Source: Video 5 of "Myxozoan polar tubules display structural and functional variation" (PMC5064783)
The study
The authors compare polar capsules, the stinging organelles of these parasitic cnidarians, in myxospores of three Myxobolus species. They stain the capsule content, trigger firing and film it. A resting capsule holds a long, coiled, inverted tubule that is ejected by turning inside out.

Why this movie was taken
It is the Myxobolus cerebralis example (the whirling disease agent). Spores came from cartilage of infected juvenile rainbow trout and were dried, then rehydrated. Toluidine blue (blue to purple) labels the anionic poly-γ-glutamate capsule content; discharge is triggered with 0.1 M NaOH. Single-panel colour light microscopy; the paper's colour clips average 12 frames per second at 0.4 µm per pixel. No clock is visible in the two frames checked, and the file may repeat frames, so real timing is uncertain. The caption says a red circle marks a capsule about to discharge, black and red arrows mark dye, and the scale bar is 5 µm. Species is taken from the caption and file number.

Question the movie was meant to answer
What happens to the tubule and to the dyed capsule content when a capsule fires?

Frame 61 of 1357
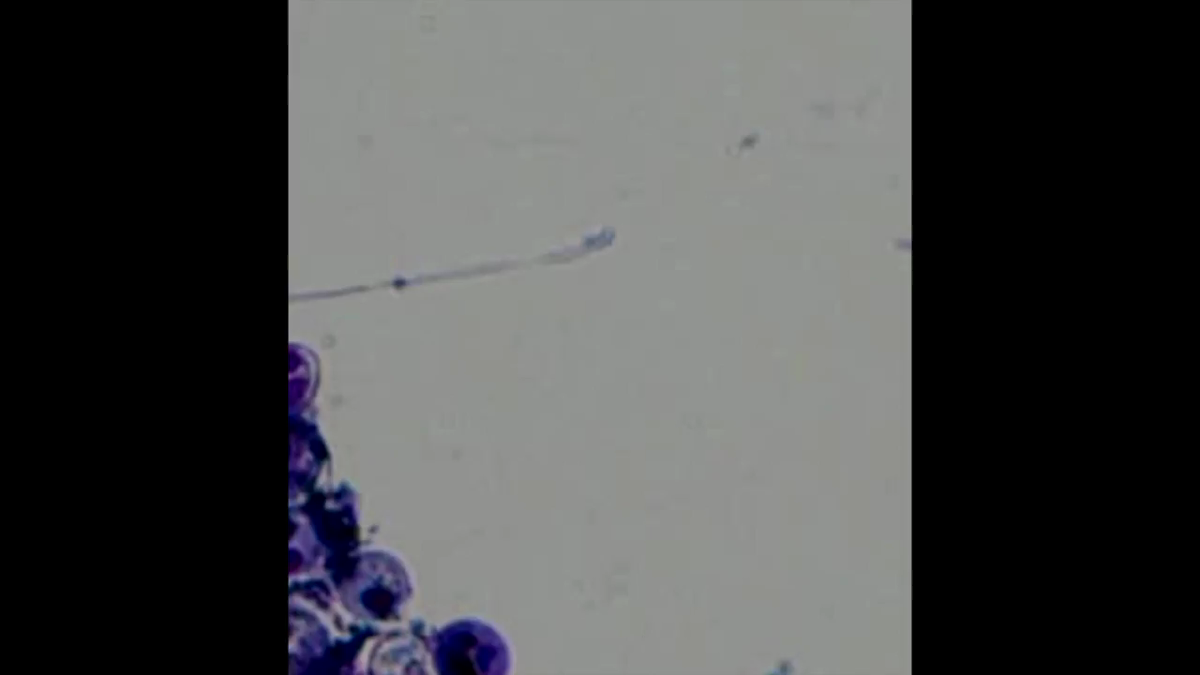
These are myxospores of *Myxobolus cerebralis*, each built from two hardened valves around an infective sporoplasm and two polar capsules. Each capsule is a cnidarian stinging organelle made inside a single cell, with a tubule coiled and inverted within it. In the life cycle, the spore is swallowed by the worm *Tubifex tubifex*, where the fired tubule is thought to anchor it to the gut lining. In related cnidarian nematocysts, poly-γ-glutamate and its counterions draw in water, and the resulting pressure drives eversion. Here NaOH replaces the natural trigger, and toluidine blue bound to the polyanion shows whether the content stays in the capsule, enters the tubule or escapes.

Most spores in the clump still hold strongly stained bodies, probably loaded capsules, although dye in the sporoplasm may contribute; one at the clump's edge shows two of them. A few paler spores may have lost content or taken up less stain. At least one tubule appears to be already out: a thin thread reaches well beyond the clump, ending in a wider, stained tip. A dense spot partway along it could be trapped content or only stuck debris. The stained thread suggests that capsule content has entered the tubule, but stain on its wall could look similar. Its capsule is out of view, and one frame cannot show whether it is still everting.

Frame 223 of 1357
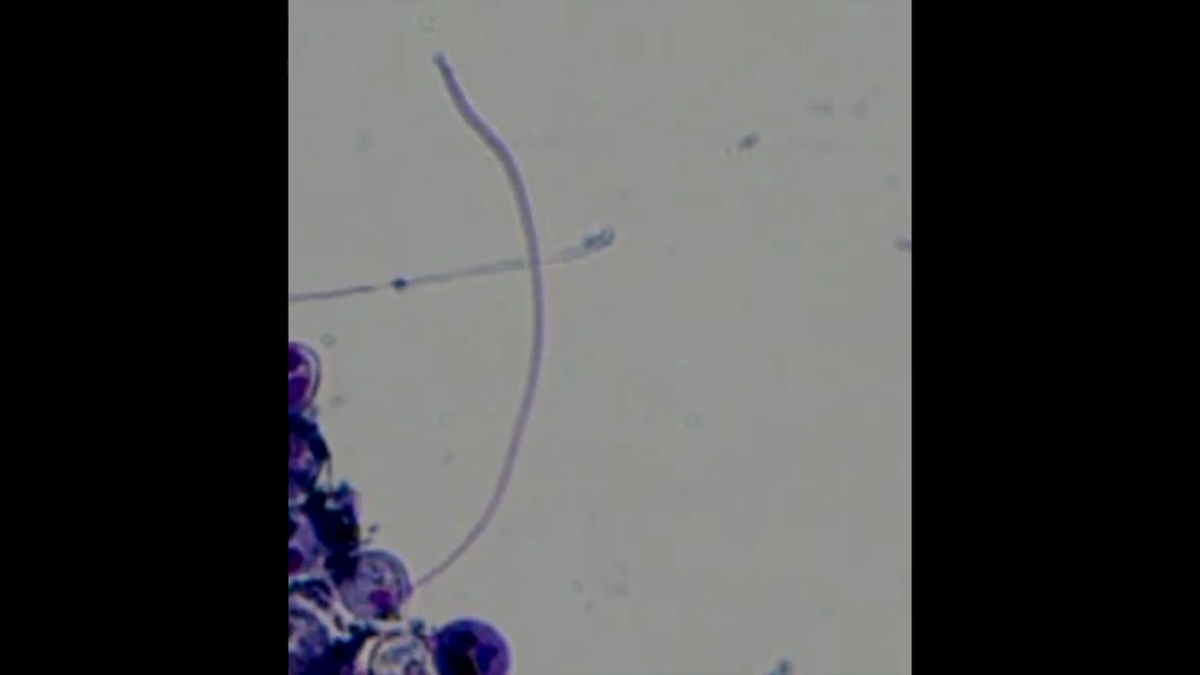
The circled spore has fired one of its polar capsules. Eversion is nearly instantaneous: within about six movie frames a tubule many spore diameters long stands out, so unfolding is fast compared with what follows. At the same step the dense stained body in the spore shrinks and pales, losing about 30% of its stain. It then keeps paling more slowly, to a little over half of its starting stain, and turns reddish, while the tubule's stain rises by roughly a sixth. Together these changes suggest that poly-γ-glutamate moved from capsule into tubule in a burst followed by a slower trickle, though a stained wall could contribute. The remaining stain may be leftover content or the second capsule.

The tubule then changes slowly. Its bow flattens while its ends stay about the same distance apart, so it becomes about 8% shorter along its path, and its distal part looks thicker and denser. An elastic wall recoiling as pressure falls would probably do this; tilt out of focus could mimic some of it. No dye cloud is visible at the tip or along the shaft. The older tubule is unchanged, so it is probably spent.

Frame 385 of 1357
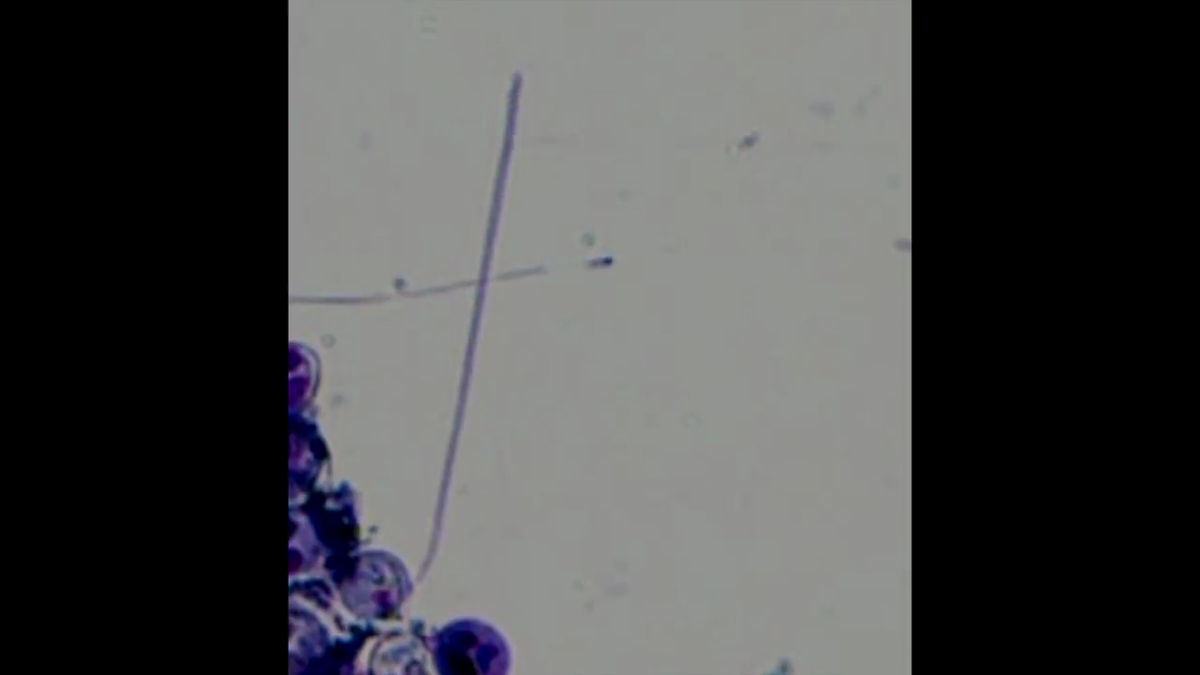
The fired tubule is drawing itself taut. Its curve straightens first near the spore, while the distal part stays bent as if stuck to the glass. The tip then lets go between two samples, and the whole tubule lies nearly straight, still attached to its spore. Along its path it is now about an eighth shorter, and it keeps shortening slightly after release, so swinging straight is not the whole story. This supports elastic contraction, although tilt still cannot be excluded. Its shaft looks denser without obvious thickening, so fluid may be leaving while stained material remains; no dye cloud is visible.

The older tubule shifts just before the tip lets go, probably tugged by contact with the newer one or moved by a brief flow. Its dense spot stays behind, so it was stuck material, not content within the shaft. Part of its wide tip also stays behind, leaving a compact stained end. The stained body in the fired spore pales only slightly more and levels off at about half its original stain, reddish in hue, so emptying through the capsule mouth has nearly stopped.

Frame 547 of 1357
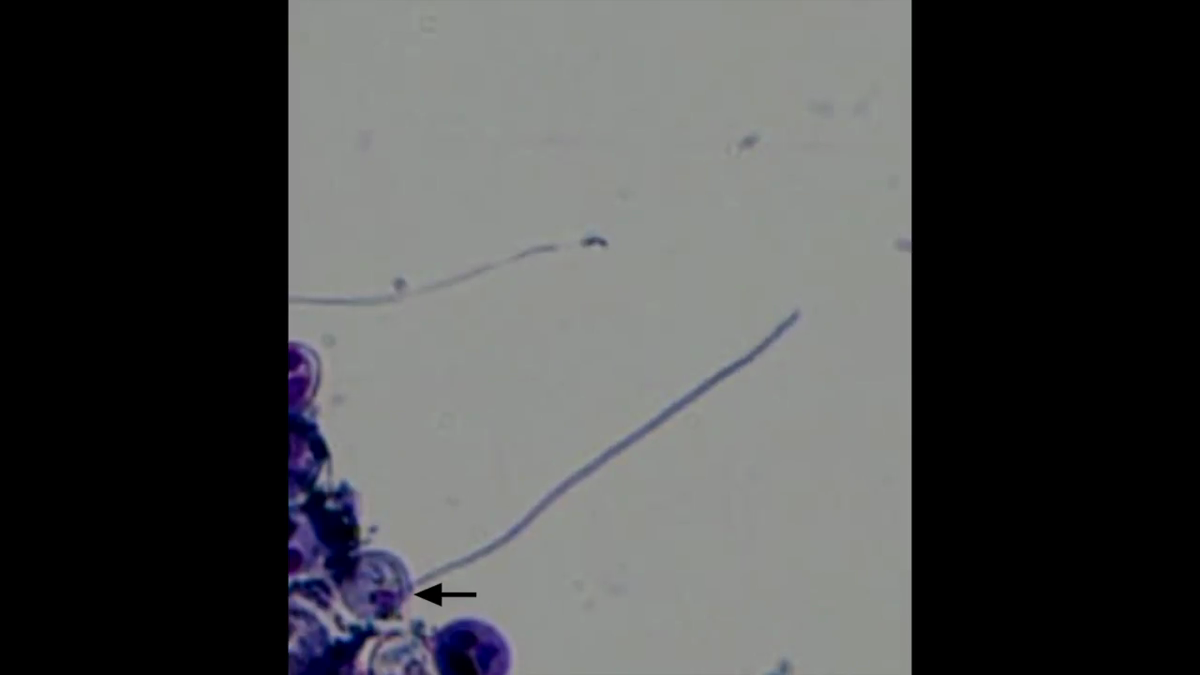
The fired tubule now swings about its attachment to the spore, quickly at first and then more slowly, as if released tension were being damped by viscous drag. Its base leads and its distal part trails in a bow that partly relaxes into gentle waves. A tether dragged by flow would more likely be led by its free tip, so the near-spore bend is probably straightening elastically. The older tubule's end drifts the opposite way, which also argues against one uniform flow.

The new tubule becomes about 10% shorter along its path. That it keeps shortening while its direction swings widely supports elastic contraction over tilt. Once the swing slows, its shaft looks narrow, dark and sharp, and the toluidine blue drifts a little further toward its non-metachromatic hue. Poly-γ-glutamate-bound dye may be spreading out or being lost while the wall stays stained, but alkali and refocusing could contribute.

The arrow draws attention to the spore's exit, where the stained body stops paling and begins to darken again, by about an eighth, losing its reddish hue. An untouched second capsule would not be expected to change like this, so dye may be rebinding inside the spore. No dye cloud appears at the tip.

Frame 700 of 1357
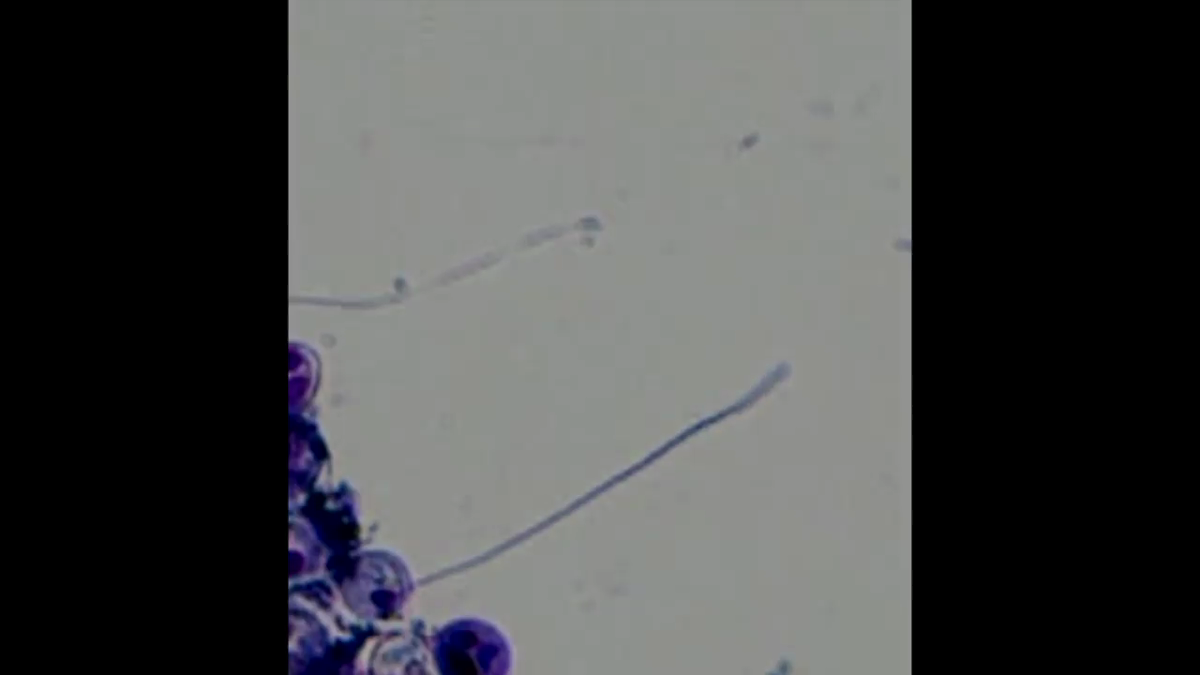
The fired tubule keeps contracting while its swing toward the clump slows and nearly stops. The bend near the spore smooths out, and the distal part bends one way and then the other, as expected of a flexible filament no longer held straight by pressure. Along its path it loses roughly another 8%, gradually. That fits an elastic wall settling after pressure falls, though tilt contributes.

Stain becomes densest in the distal half of the shaft, while the part near the spore is paler. Contraction may be concentrating stained wall or retained poly-γ-glutamate there, but focus matters too. Only at the end does the tip look broad and pale. It has probably lifted out of focus, although swelling or dye starting to leave is possible; no detached cloud is visible. The older tubule likewise blurs into segments while its base stays sharp, suggesting that it is lifting too.

The fired spore's stained body darkens by about another fifth and turns from reddish to deep violet-blue dye binding, while neighbouring spores hardly change. It is therefore neither draining residue nor a capsule left untouched by firing. Dye re-entering and binding remaining material is one explanation; a second capsule taking up dye or rolling into view is another.

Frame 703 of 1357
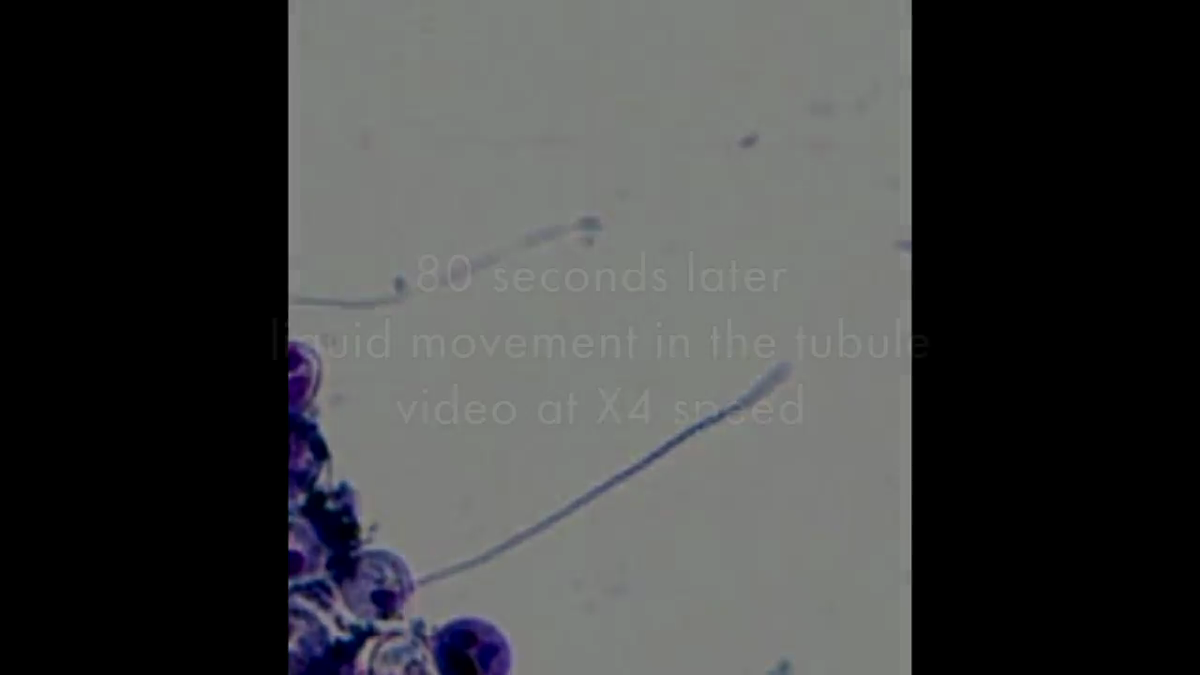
The fired tubule and its spore show no biological change here: the tubule stays at the same length and bend, with its distal half densely stained and its tip broad and pale, and the spore keeps its compact stained body. The overall darkening is the film fading into a caption, not stain being gained.

The caption says the next sequence begins 80 seconds later, runs at four times speed and shows liquid movement in the tubule. The authors therefore read the tubule as still holding mobile fluid more than a minute after eversion, which these frames do not yet show. If so, firing would have a second, slow phase, probably driven by residual pressure, wall recoil or continuing hydration of poly-γ-glutamate. Stained material shifting along a stationary shaft would support internal flow better than a change in overall darkness, which wall staining or focus could produce. Any apparent speeds there must be divided by four.

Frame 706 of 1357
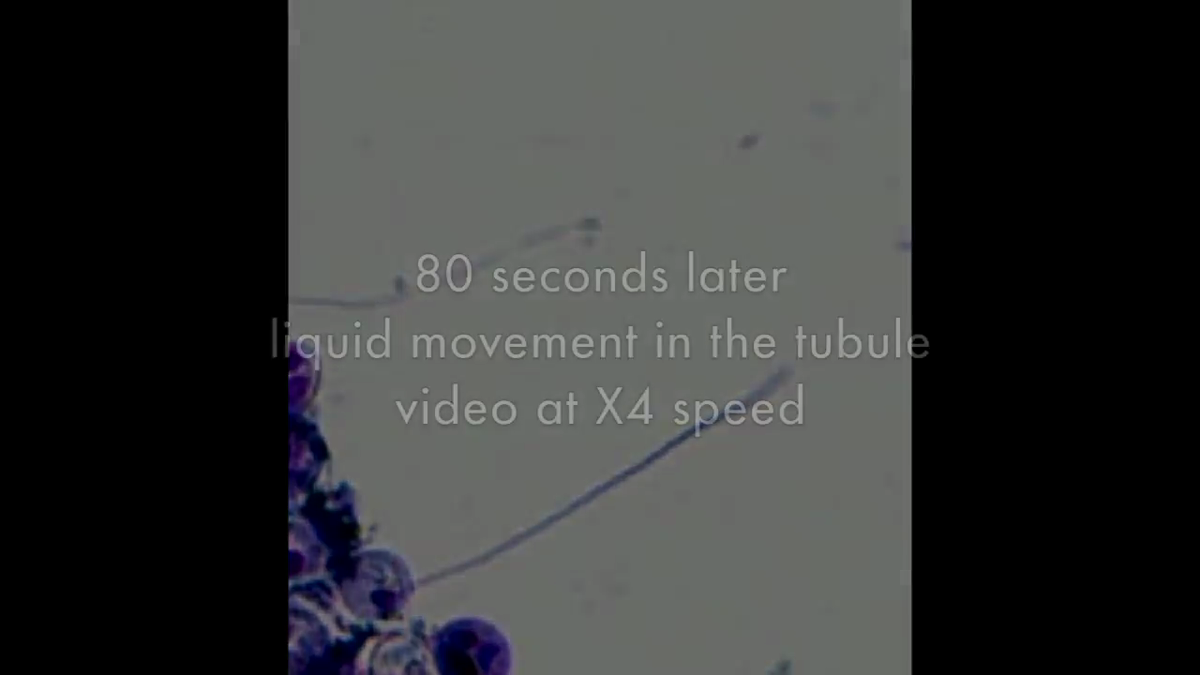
The fired tubule, its spore and the older tubule show no biological change over these three frames. The shaft keeps its length and gentle bend, its distal half is still the more densely stained, and the spore still holds its compact stained body. The dimming is the caption transition, so it says nothing about toluidine blue or poly-γ-glutamate leaving the tubule. Because the interval is so short and the picture may be held still during the fade, this stillness is not evidence that contraction or internal flow has ended.

This is the last view before the stated 80-second gap, so it serves as the baseline: a long, attached tubule, stained along its shaft, with no detached dye cloud at the tip.

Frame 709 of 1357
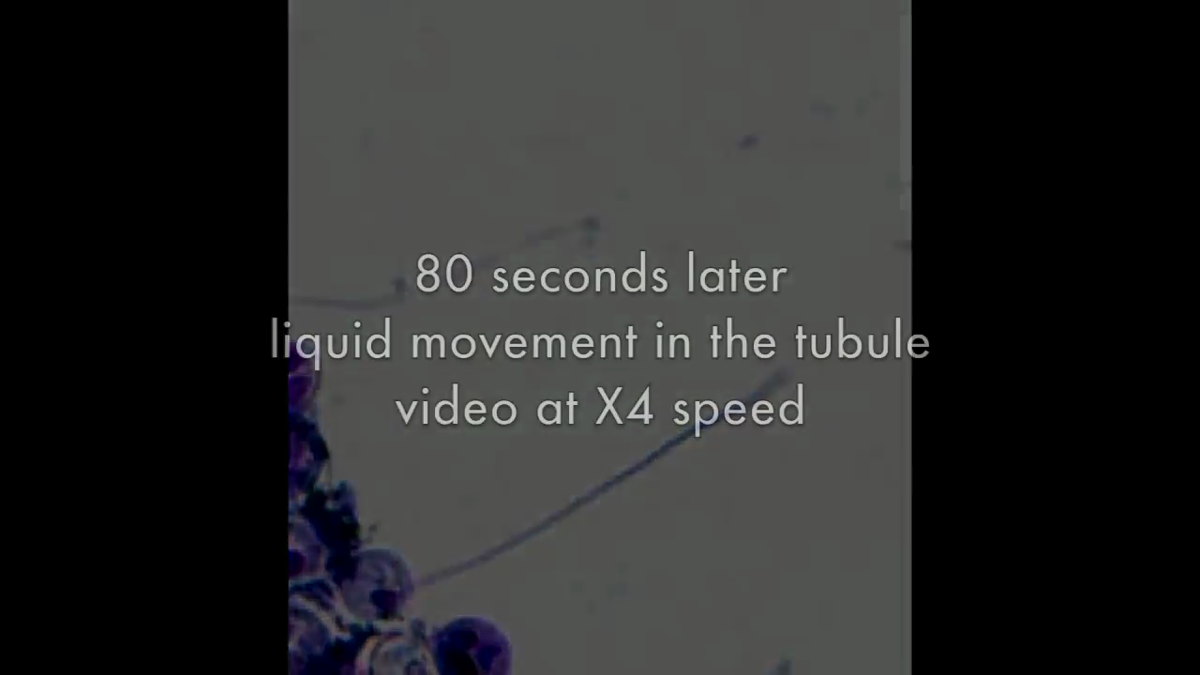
The fired tubule, its spore and the older tubule again show no biological change: the shaft keeps its course and gentle bend from the same spore, the distal half remains the denser part, and the spore keeps its compact stained body. The tubule's tip and the older thread look fainter only because the fade deepens, so this is not toluidine blue or poly-γ-glutamate being lost.

I called the previous frame the last view before the 80-second gap, but this one still shows the earlier scene, so the baseline extends to here. The fluid movement named in the caption has not yet appeared, and whether the tubule still holds mobile content remains open.

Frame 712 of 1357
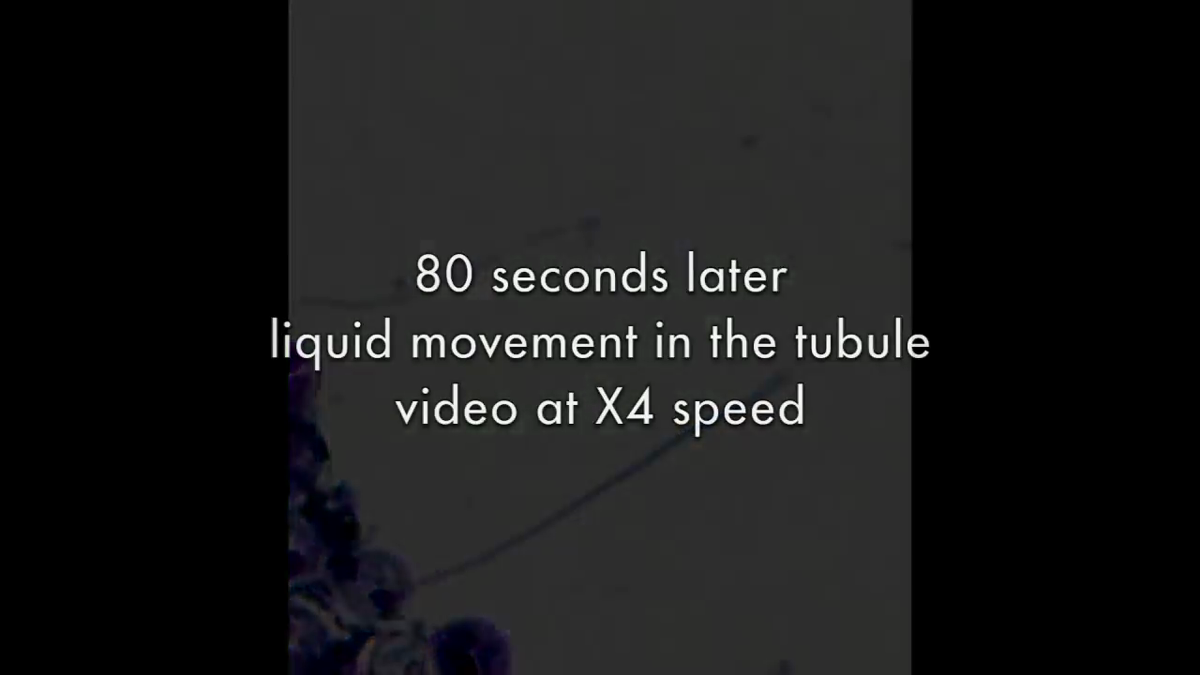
The fired tubule, its spore and the older tubule show no biological change: the shaft still leaves the same spore along the same gentle bend and reaches as far as before. The scene is now almost lost in the fade, so the fainter tip, older thread and stained bodies in the clump cannot be read as toluidine blue or poly-γ-glutamate leaving them. At this darkness, a small shift of stain along the shaft would also be missed.

This is still the earlier scene, so the 80-second gap has not yet been crossed and the fluid movement named in the caption remains untested. When the picture returns, any difference in the tubule's length, position or stain will combine whatever happened unseen during that gap with any refocusing, so only changes within the new sequence can show flow directly.

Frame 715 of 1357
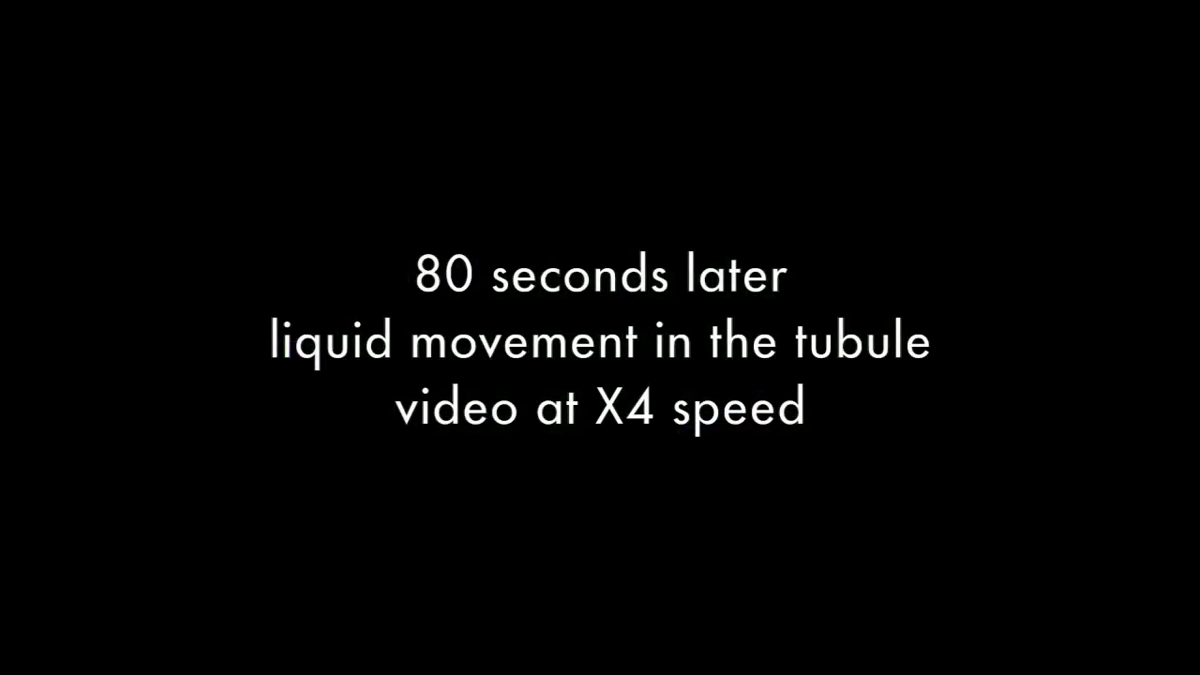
The fired tubule and its spore cannot be followed here: the scene has faded out completely, leaving only the caption, so this interval shows nothing about contraction, stain or flow. The baseline for the first sequence therefore ends at the previous frame.

The stated 80 seconds pass unseen. Over that time the tubule wall could finish recoiling, poly-γ-glutamate could keep hydrating or seep out, and the alkali could go on altering both the wall and its toluidine blue binding, but these are guesses. If the tubule is still attached and unevenly stained when it returns, the direction in which stained material moves will be informative. Movement from spore to tip would suggest that the capsule or wall is still pushing content outward, whereas back-and-forth shifts would point to local wall contraction or outside disturbance.

